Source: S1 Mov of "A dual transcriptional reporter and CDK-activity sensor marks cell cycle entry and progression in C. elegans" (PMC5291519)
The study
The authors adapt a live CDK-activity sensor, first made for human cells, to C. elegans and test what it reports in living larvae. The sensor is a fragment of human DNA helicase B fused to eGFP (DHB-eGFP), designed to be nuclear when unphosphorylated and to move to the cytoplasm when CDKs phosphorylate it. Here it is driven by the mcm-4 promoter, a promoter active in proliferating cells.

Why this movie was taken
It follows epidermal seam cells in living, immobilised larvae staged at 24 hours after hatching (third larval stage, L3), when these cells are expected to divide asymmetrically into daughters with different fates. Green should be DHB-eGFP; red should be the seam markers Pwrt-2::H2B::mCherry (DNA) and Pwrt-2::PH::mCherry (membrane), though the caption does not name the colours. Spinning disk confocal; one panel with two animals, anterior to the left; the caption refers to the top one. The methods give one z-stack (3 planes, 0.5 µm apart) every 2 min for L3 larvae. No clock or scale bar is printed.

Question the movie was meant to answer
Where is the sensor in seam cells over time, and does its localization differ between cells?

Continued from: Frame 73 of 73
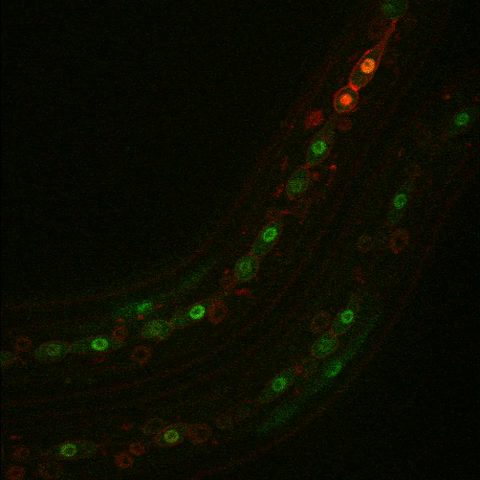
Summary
Seam cells are epidermal stem-like cells; each division should yield one daughter that pauses and one that re-enters the cycle. DHB-eGFP reports this through CDK phosphorylation, which moves it out of the nucleus. In the upper animal, most undivided cells keep sensor out of their nuclei at 0 min, so CDK activity is probably high. Four cells enter anaphase between about 6 and 28 min and a fifth at 50 min, all along the body axis. Both sisters load sensor into their re-forming nuclei about 8–16 min after anaphase, as CDK activity probably falls. From about 30–40 min after anaphase, and more clearly by 60 min, anterior nuclei of the four earlier pairs lose much of theirs while posterior nuclei stay bright; the fifth pair has not clearly split by 36 min. At frame 45 the view of this animal changes abruptly, so later cells cannot be matched to watched divisions, but every pair then seen shows posterior bias, without visible fusion, to 144 min. The lower animal starts already divided with the same bias. From about 116 min its anterior daughters lose their sensor one by one while an H2B-marked nucleus persists, probably by fusing with hyp7.

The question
Mostly clear for localization, partly for its meaning. Sensor is depleted from most nuclei before division (frame 1), spread through mitotic cells (frame 26), and nuclear in both sisters soon after division (frame 18). It then differs by position: posterior nuclei hold about three times their cytoplasm and anterior ones about one and a half to two (frames 39, 44, 54, 73). The difference recurs in several pairs and outlasts focus shifts. Anterior nuclei never return to pre-division exclusion, so CDK reactivation looks partial. S-phase entry was not measured, and diffuse signal during mitosis cannot report CDK level once the envelope opens.

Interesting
1. Anterior daughters look smaller, by about a fifth or more in section. In the posterior cell, the chromosome sets sit toward the anterior end (frame 26), so the tapered process goes to the posterior daughter. Cell geometry or polarity could set this. Fairly sure of the pattern in these sections, unsure of volume. Test with 3D segmentation, and spindle position in Wnt-pathway mutants.

2. Divisions do not run in simple order along the body: the anterior-edge pair and a mid-row cell go first, and the posterior cell about 44 min after that mid-row cell. Sisters in four pairs split about 30–40 min after their own anaphase, suggesting a timer started by each division. Moderate for the order, low for a timer: one animal, few pairs. Test by aligning nuclear-to-cytoplasmic ratios to anaphase across many larvae, with and without the CDK inhibitor CKI-1.

3. In the lower animal, an anterior nucleus keeps its H2B but loses about two thirds of its sensor between frames 65 and 66, together with its PH outline, while its sister is little changed. Fusion with hyp7, diluting the sensor, is the best reading. Moderately confident; the animal moves and membrane opening is unresolved. Test with a junction marker and *eff-1* fusion mutants.

